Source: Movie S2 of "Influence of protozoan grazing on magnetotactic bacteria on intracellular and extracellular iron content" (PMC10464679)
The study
The authors feed a model ciliate protist, Tetrahymena pyriformis, with the magnetotactic bacterium Magnetospirillum magneticum AMB-1, which makes intracellular magnetite crystals (magnetosomes), and test what this feeding does to the protist and to the iron inside and outside its cells.

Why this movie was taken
It is part of the basic description of the fed protists. Live T. pyriformis cells that had been given AMB-1 (the text describes overnight incubation; the exact time for this movie is not stated) are filmed within a drop of culture. Single panel, transmitted light, probably on an inverted phase-contrast microscope with a colour camera; no fluorescent marker, so colour reports nothing specific. A bar magnet is present and its orientation is reversed at 5, 9, 15, 18 and 23 s of the movie. Playback is 1× speed. There are 300 frames; no clock, scale bar or magnet direction is visible in the frames supplied, and the frame interval is not stated.

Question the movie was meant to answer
Does reversing the magnet affect how the fed T. pyriformis cells move or orient, and if so, how?

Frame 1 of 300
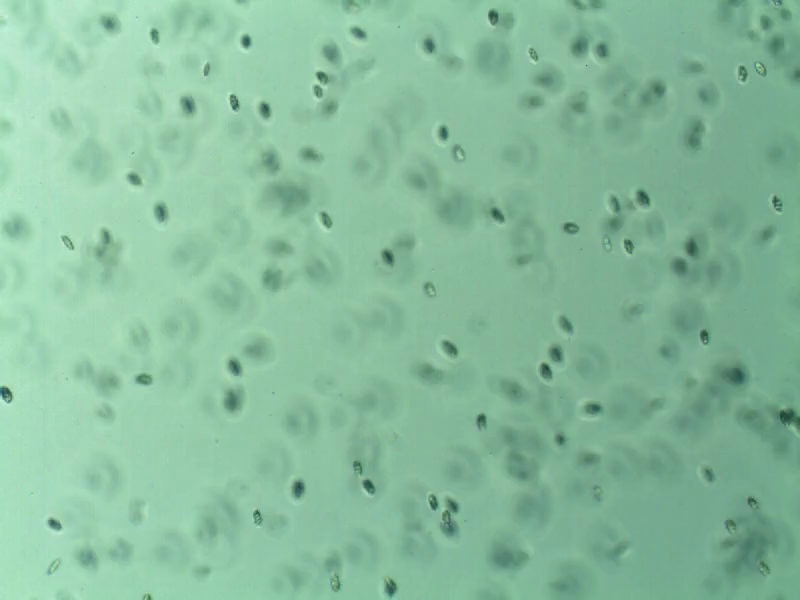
The ciliate *Tetrahymena pyriformis* is swimming in a drop after being fed the magnetotactic bacterium AMB-1. Each *Tetrahymena* is a single cell driven by rows of beating cilia, normally spiralling forward along its long axis. Cilia around its mouth sweep bacteria into food vacuoles, which acidify and digest the prey. AMB-1 carries chains of magnetite crystals that act as a compass needle, so a grazer may inherit that magnetic material.

The experiment asks whether it inherits a usable moment. If the ingested crystals keep a net permanent moment fixed relative to the cell body, reversing the magnet should exert a torque that turns the cells around. If the crystals are jumbled, dissolving or free to rotate inside vacuoles, their moments could cancel or realign without turning the host. Simple attraction to the magnet would not depend on its polarity.

At this moment the oval cells are spread through the depth of the drop, some sharp and many blurred. Several sharp cells have dark, granular interiors, consistent with filled food vacuoles, though focus also affects darkness and magnetite cannot be identified here. Many long axes share a similar oblique tilt, but others lie across it. That hints at partial alignment, yet one still frame cannot show swimming direction or a magnetic cause.

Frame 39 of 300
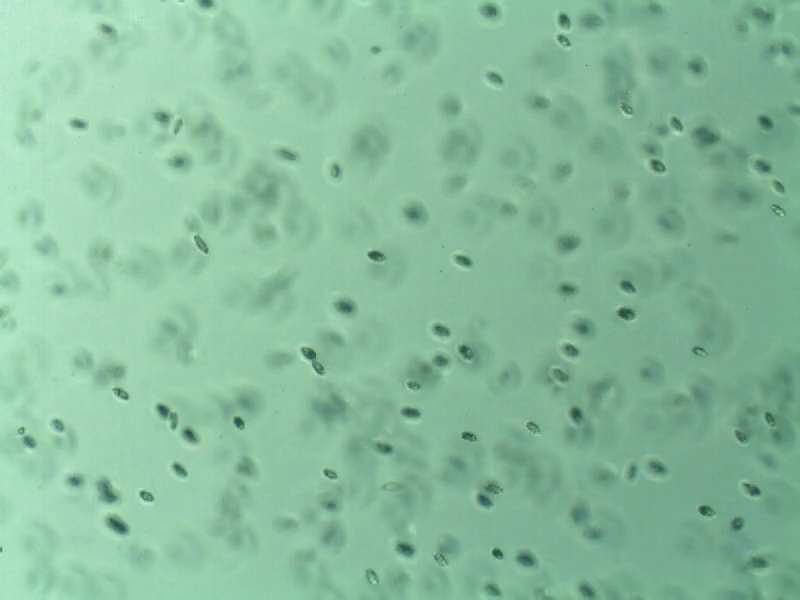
The fed *Tetrahymena* swim along a shared axis and mostly in the same direction, and late in this interval they begin to turn together. Up to about frame 34, roughly 60% of the followed steps run one way along the steep axis and about 20% run the opposite way. The opposed swimmers move at least as fast, so drift of the fluid cannot explain the bias. From about frame 37 the bodies and paths swing in one rotational sense, and by frame 39 the common axis has turned by about 30°, though several steep cells remain.

Independent steering should scramble the headings, so a shared heading and a shared turn point to a common external cue. A magnetic torque is the likely one: ingested crystals whose net moment is coupled to the cell body would turn the host as the field direction changed. The cells advance about one body length per frame. In other work *Tetrahymena* about 50 µm long swims near 450-500 µm/s (PMC3794946, PMC8531007), which would mean roughly 9 frames per second and place this turn close to the listed 5 s reversal. The magnet itself is not visible, and the turn is not yet complete. The cells remain spread through the drop, with no gathering toward a magnet.

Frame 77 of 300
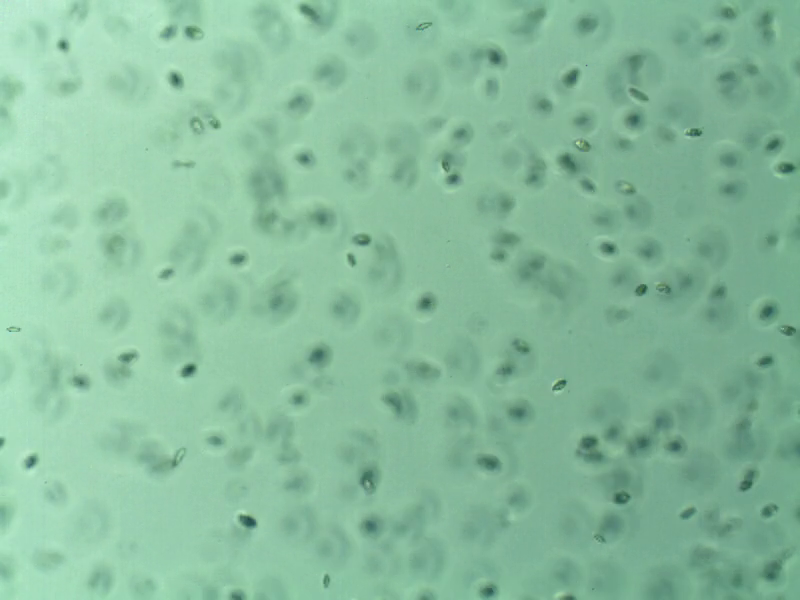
The fed *Tetrahymena* complete a U-turn and now mostly swim back the way they came. Between about frames 37 and 47 many cells trace smooth, forward-moving arcs through roughly 180°, all in the same rotational sense. By frames 46-70 about 60% of followed steps run opposite to the opening heading and about 25% along it. The flat tilt near frame 39 was the middle of this turn, and the return of the steep axis hides the fact that its front and rear ends have exchanged places.

This is what a moment fixed in the cell should do when the field is reversed: the torque turns the body and the cilia keep pushing it forward. A minority answers with the opposite polarity: at least three cells that first swam against the majority also curved round by about 180°, again in the same sense. Their ingested magnetite may point toward the rear rather than the front. Some cells did not turn.

From about frame 72 a second collective turn begins, and by frame 77 many bodies lie across the old axis. The two turns are about 36 frames apart, fitting the 4 s between the listed 5 and 9 s reversals at about 9 frames per second. The cells stay dispersed, giving no sign of bulk attraction.

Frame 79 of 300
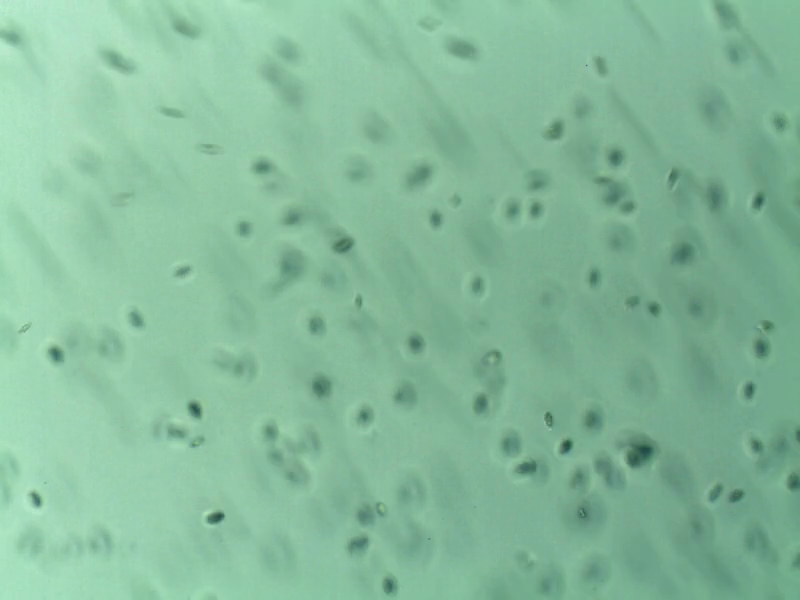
The *Tetrahymena* are still in the middle of their second collective turn when the whole view is jolted. Between frames 77 and 79 the followed cells continue to curve in the same rotational sense as before, and by frame 79 the average body axis has swung well past the flat position and leans the opposite way. Several sharp cells advance about a body length per frame, which fits ciliary swimming along these arcs, while another barely moves and gradually rotates. A torque on ingested magnetite as the magnet is turned would produce this.

In frame 79, faint parallel streaks several body lengths long are overlaid on cells that stay sharp and continue from the frame before. A sudden movement of the drop or stage late in the exposure would do this, perhaps as the magnet was handled, although a brief flow is not excluded. The streaks therefore say nothing about swimming, but the turn had already begun before them, so the jolt did not cause it.

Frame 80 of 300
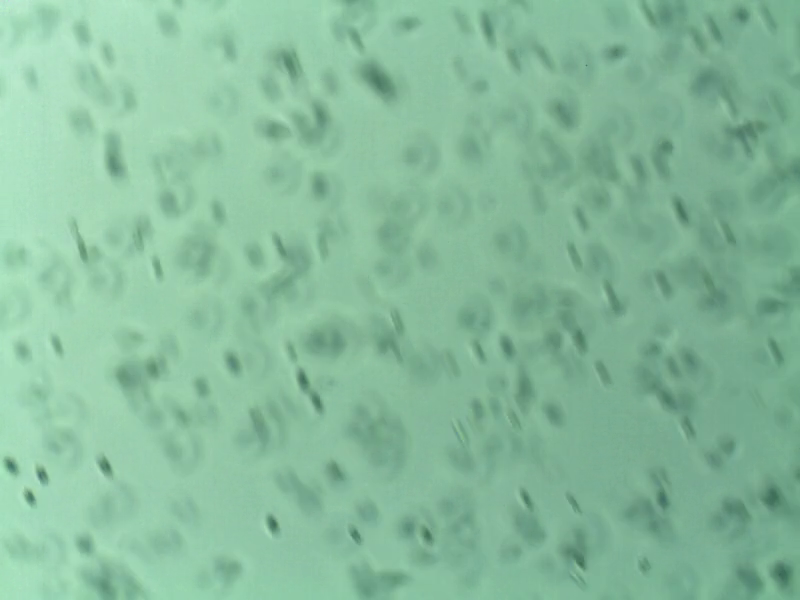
The *Tetrahymena* in view are replaced by a different, denser set within one frame, which is too fast for ciliary swimming. No cell from frame 79 can be confidently followed, so this is most likely a shift of the drop or viewing depth, or strong flow; a cut in the recording is also possible. The higher density therefore does not show cells gathering toward the magnet.

Many of the sharper cells now appear as short, parallel streaks on a common steep tilt, while a few lie across it. Motion during the exposure stretches their outlines, so this tilt mostly gives the direction of displacement and cannot be read as magnetic alignment. The end of the collective turn that was under way is therefore hidden, and which way the cells now head must be judged once the motion stops.

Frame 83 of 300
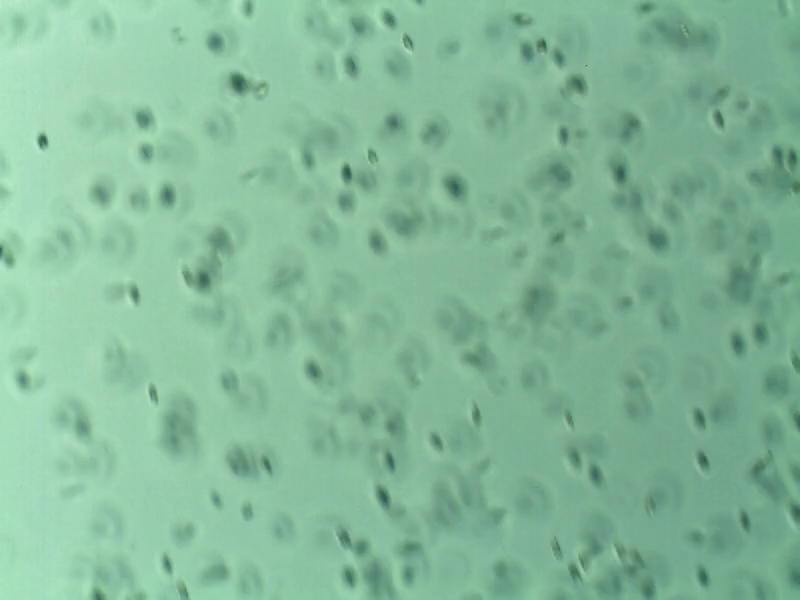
The *Tetrahymena* are still being displaced as a group, but their true outlines are returning, so body orientation is becoming readable again. Between frames 81 and 82, neighbours over much of the field keep their arrangement while shifting together by about five body lengths. Sharp and blurred members move alike, which is hard to explain by independent ciliary swimming and fits the whole drop or stage shifting better than a flow that differs with depth.

The streaks of frame 80 have shortened to compact ovals. Axes look more varied at frame 82, while at frame 83 many sharp cells, especially in the lower field, share a steep tilt. That could be a regained magnetic heading at the end of the turn, but residual blur or flow could contribute. Some rounder cells may be seen partly end-on. Swimming direction cannot be read while the view is moving, and the crowding still cannot be read as attraction.

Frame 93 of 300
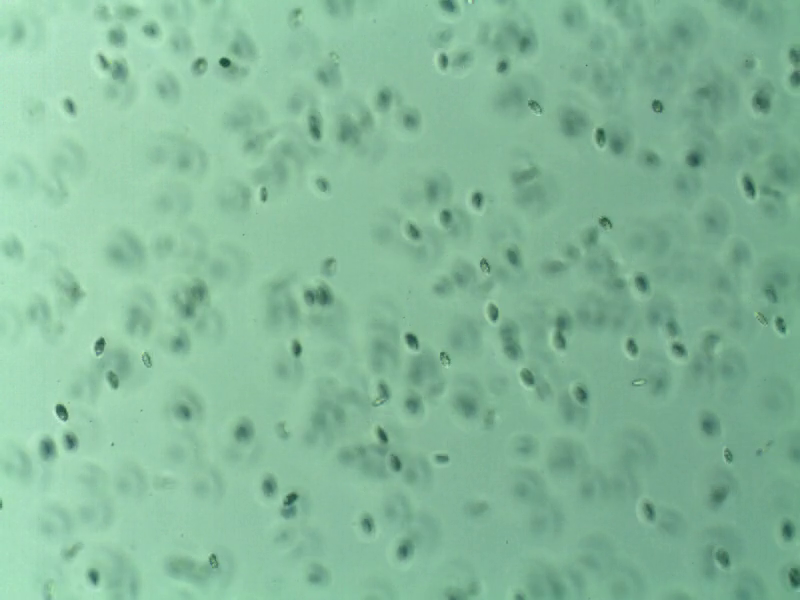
The *Tetrahymena* have regained independent ciliary swimming, and most now travel along the steep axis in their opening direction again: the second collective turn has reversed them a second time. The group displacement largely stops by about frame 86, although small jolts continue. By frames 91-93 the average heading is opposite to that of frames 46-70, at about a body length per frame. The view itself changed in between, so the reversal is read from the population rather than from the same cells; the arcs begun before the jolt show how it came about.

A minority goes the other way along the same axis, which no uniform drift could produce. With blur gone, the shared steep tilt is good evidence of alignment, while a few cells lie across it and swim along their own axes.

A common axis with unequal, opposed headings suggests that the ingested crystals' net moment points the same way relative to the front in most hosts and the opposite way in some. How vacuole packing would acquire a preferred polarity is unknown; some opposed swimmers may also be weakly magnetic cells that never turned. The cells remain dispersed, giving no sign of attraction.

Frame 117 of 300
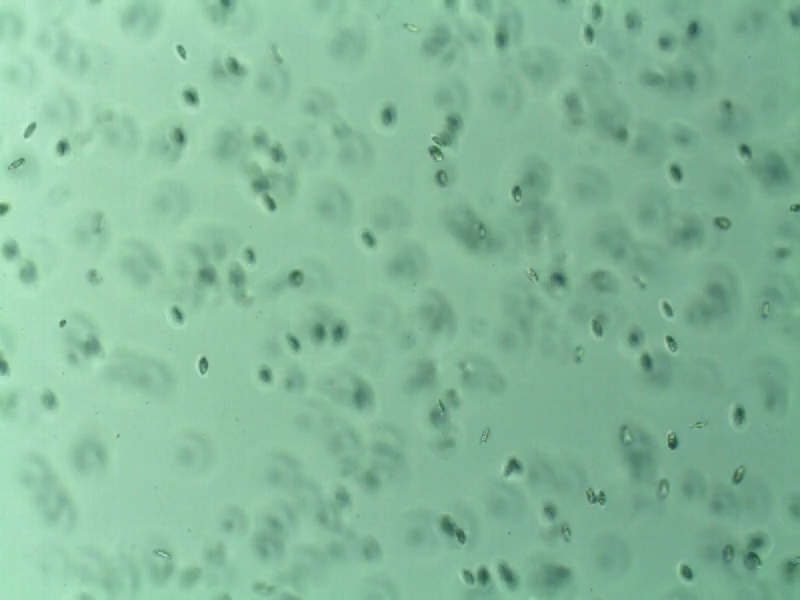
The *Tetrahymena* keep swimming while the population holds both its steep axis and its heading: about 60% of followed steps run in the opening direction and about 25% the opposite way, with no collective turn. A cue that outlasts the disturbance is acting, which makes flow from the jolt a weaker explanation. A steady magnetic torque on ingested magnetite would fit. At about 9 frames per second this stretch falls between the 9 and 15 s reversals, so a quiet spell is expected.

At frame 117 most of the clear exceptions are slender, pale cells lying flat or leaning the opposite way, although some pale cells share the axis. Among sharp, followed swimmers the palest third join the majority heading less often than the darkest third. Paler cells probably hold fewer filled vacuoles, so perhaps too little magnetite to be turned firmly. Depth and focus also affect darkness, so this remains an association. The cells remain dispersed, without attraction.

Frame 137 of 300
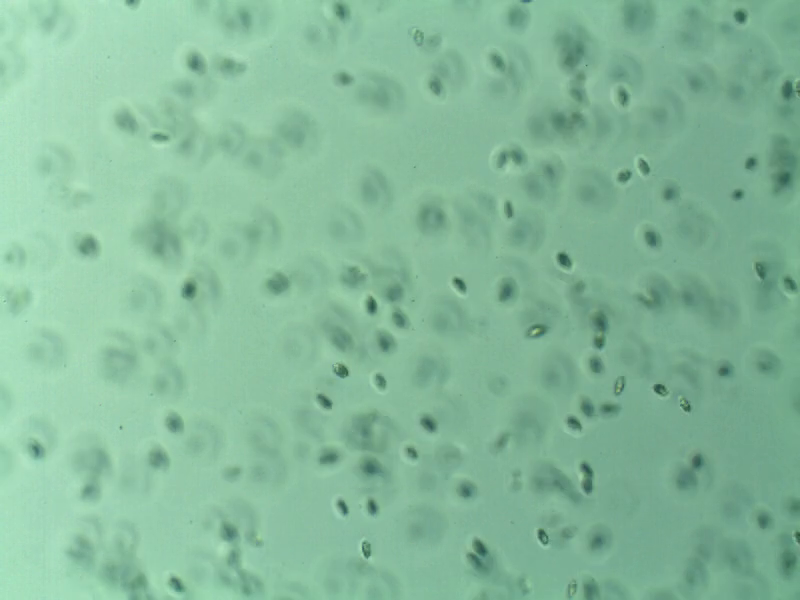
The fed *Tetrahymena* make a third collective U-turn and finish swimming opposite to their direction before it. Through about frame 129 most travel in the opening direction on the steep axis. From frames 130-131 bodies and paths swing together, lie flat or lean the other way at frames 133-134, and are steep again by frames 136-137. The average heading passes smoothly through all the intermediate directions and settles on the reverse side just after frame 137. Individual cells trace the same arcs, in the same rotational sense as the earlier turns, while some neighbours stay unturned.

The turn takes about eight frames and the cells move forward throughout, so it is steered swimming rather than the backward swimming of an avoidance reaction. Outlines stay compact, so a rapid flow like that around frame 79 is an unlikely cause. A magnet turned by hand through 180° would sweep its field round and carry coupled cells with it; the repeated sense suggests it was turned the same way each time.

The three turns, near frames 42, 78 and 134, are spaced as the 5, 9 and 15 s reversals would be at about 9 frames per second.

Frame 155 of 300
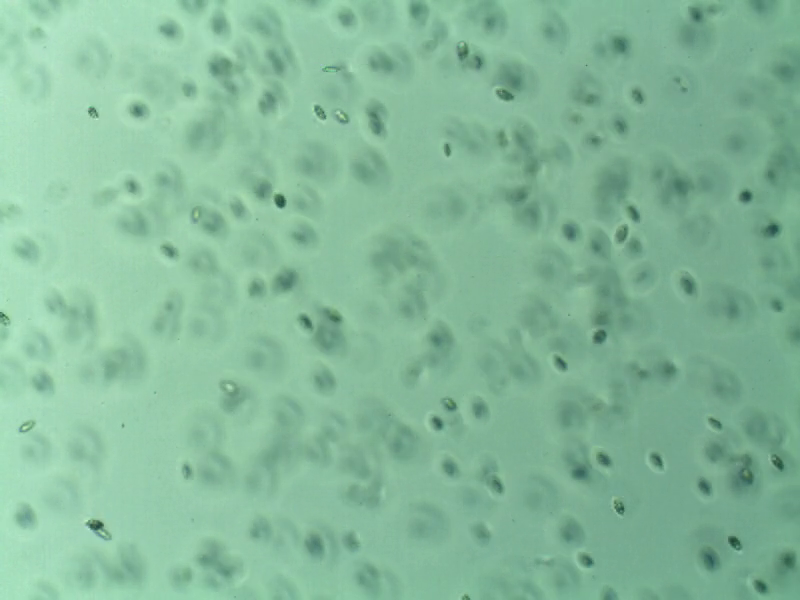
The fed *Tetrahymena* keep swimming on the recovered steep axis, now mostly opposite to the opening direction: about 64% of followed steps run that way and about 26% the other way. Individuals change places from one sampled moment to the next, but most sharp cells hold the tilt, and the average axis only begins to drift at frames 154-155. A steady field acting on ingested magnetite would hold the cells this way while their cilia drive them. At about 9 frames per second this stretch falls between the 15 and 18 s reversals, so a quiet spell fits.

Alignment is incomplete. At frame 155 several exceptions are again slender, pale cells lying flat or leaning the other way. However, a few dark cells also lean the other way between frames 143 and 152, which shows that a dark, vacuole-filled interior does not guarantee alignment. Those cells may carry weak or mutually cancelling moments, or their ciliary steering may briefly overcome the torque. The cells remain dispersed, with no sustained gathering toward a magnet.

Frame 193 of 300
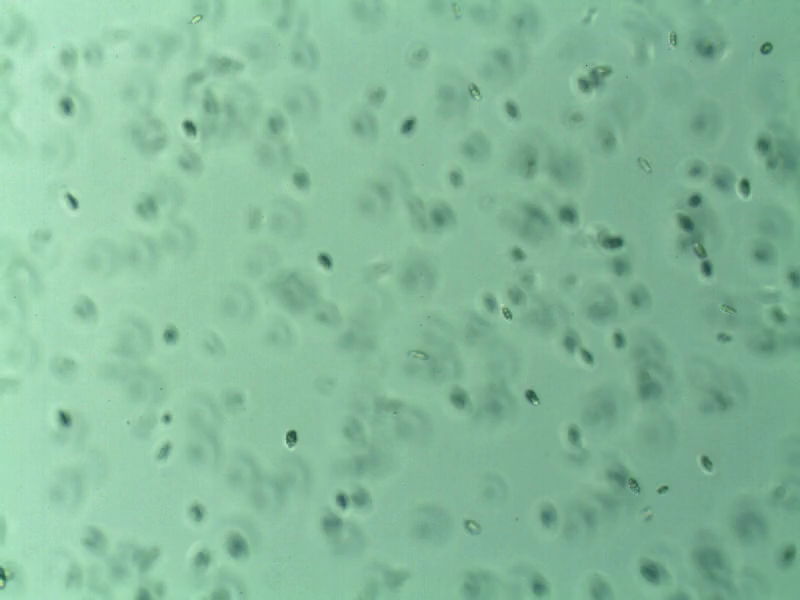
The fed *Tetrahymena* make a fourth collective turn and again reverse their swimming. From about frame 156 the bodies swing away from the steep axis, many lie flat or lean the opposite way at frames 160-162, and by frame 164 most are steep again. The average heading turns through the same sense as before. From frame 165 to 193 about 60% of followed steps run in the opening direction and about a quarter the other way, the mirror image of frames 138-154. Outlines stay compact, so flow is a weak explanation. A magnetic torque on ingested magnetite, following the magnet as it is turned, fits better.

The timing supports this. Turns centred near frames 42, 78, 134 and 162 are spaced as the 5, 9, 15 and 18 s reversals would be at about 9.2 frames per second. The 23 s reversal should then produce a turn near frame 208.

Exceptions remain at frame 193: a dark cell leaning the opposite way and some pale, flat cells, perhaps weakly magnetised. A population that changes heading at every reversal behaves as if most hosts carry a permanent moment with a front and a rear, since an induced moment alone would set only the axis.

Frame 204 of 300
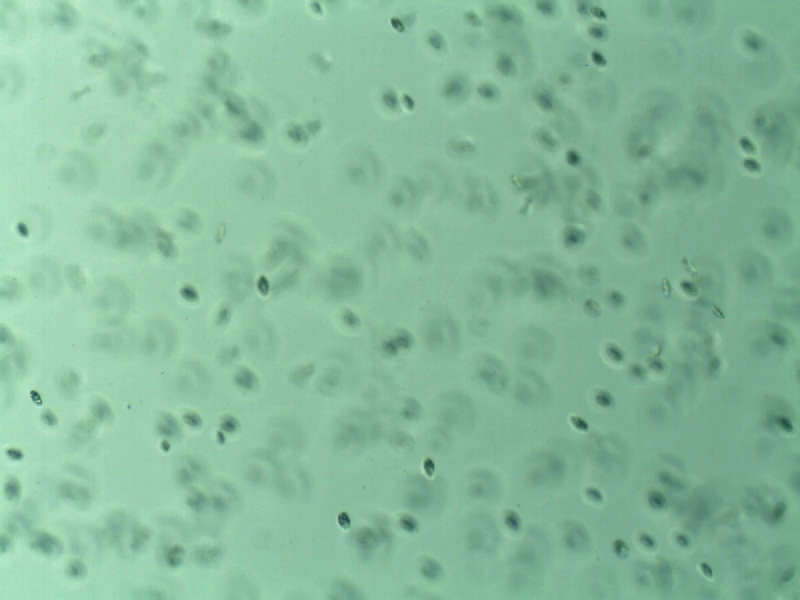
The fed *Tetrahymena* mostly swim steadily along the shared axis in their opening direction. Three dark mid-field cells move this way from frame 193 to 204 without turning back, two by about a body length per frame and one more slowly. A bulk drift would not explain this, because another sharp dark cell, lying flatter, only creeps sideways and one near the upper edge moves the opposite way. In other studies *Tetrahymena* about 50 µm long swims near 450-500 µm/s, or nine to ten body lengths per second (PMC3794946, PMC8531007), so this pace suits roughly 9 frames per second.

The common heading fits a moment from ingested magnetite that points the same way relative to the front in most cells. About a quarter of followed steps still run the other way, which may mark hosts of opposite polarity or weak loading.

The turn predicted near frame 208 may just be starting: many axes look somewhat flatter at frame 204, but others stay steep. If the same cells now curve round, a fifth reversal will have followed the schedule.

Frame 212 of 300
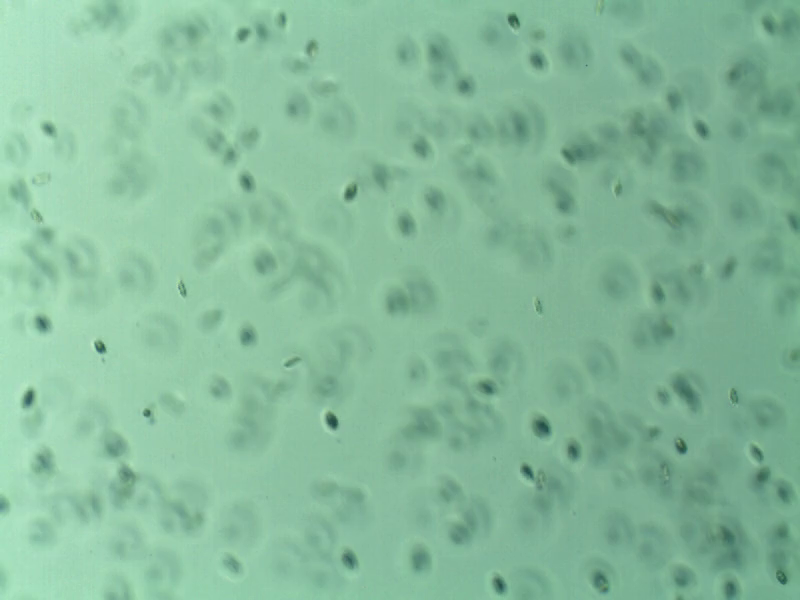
The fed *Tetrahymena* make their fifth collective turnaround, again in the same rotational sense. Several dark cells in the lower half of the field, followed from about frame 206 or 207, first head along or below the horizontal, then curve up and finish swimming roughly opposite to their start. Their bodies swing with the path, flat at frames 207-208, and in some cases leaning the opposite way, before regaining the steep tilt by frame 212. They arc forward rather than back up, so this is steered turning, not the ciliary reversal of an avoidance reaction. A small particle among them hardly moves through frame 211, so flow cannot explain it; brief shifts of the whole view at 204-205 and 211-212 are separate.

Turning in the same sense suggests that ingested magnetite, mechanically coupled to the cell, follows a magnet swept round by hand the same way each time. The timing fits the 23 s reversal at about 9.2 frames per second, as predicted. An induced moment could also follow one sweep, but five reversals of a shared heading make a permanent moment the likelier source. Some cells still lean the other way or lie flat, so the response is uneven or incomplete.

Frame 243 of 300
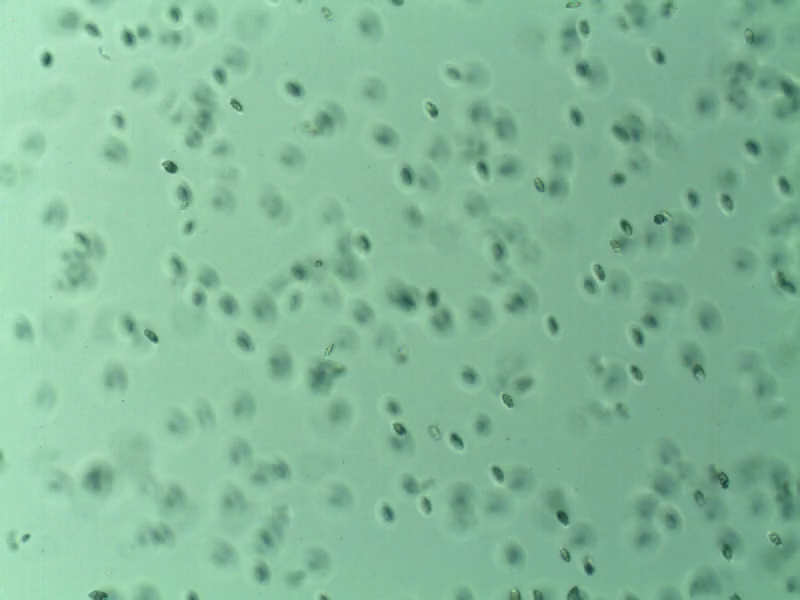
The fed *Tetrahymena* settle back onto their steep common axis after the turnaround and now mostly swim opposite to the opening direction: about 60% of followed steps run that way and about 26% the other way. They hold this heading from about frame 214 to 243 while their cilia keep them moving, and no collective swing appears. If 23 s was the last reversal, a quiet spell is what a stationary magnet acting on ingested magnetite should give, so this supports the rate of about 9 frames per second.

Among the sharp swimmers followed here, the darkest third nearly all keep to the axis and most share the majority heading, while the palest third do so far less often. Heavier vacuole filling probably brings a stronger net moment, although few cells were compared and focus affects darkness.

At frame 243 the alignment looks especially clear, with only scattered exceptions, such as a dark, nearly flat cell among steep neighbours. More cells are sharp at once, probably because the focus or viewed depth changed, so the apparent crowding is not evidence of attraction and the tighter alignment may partly reflect better visibility.

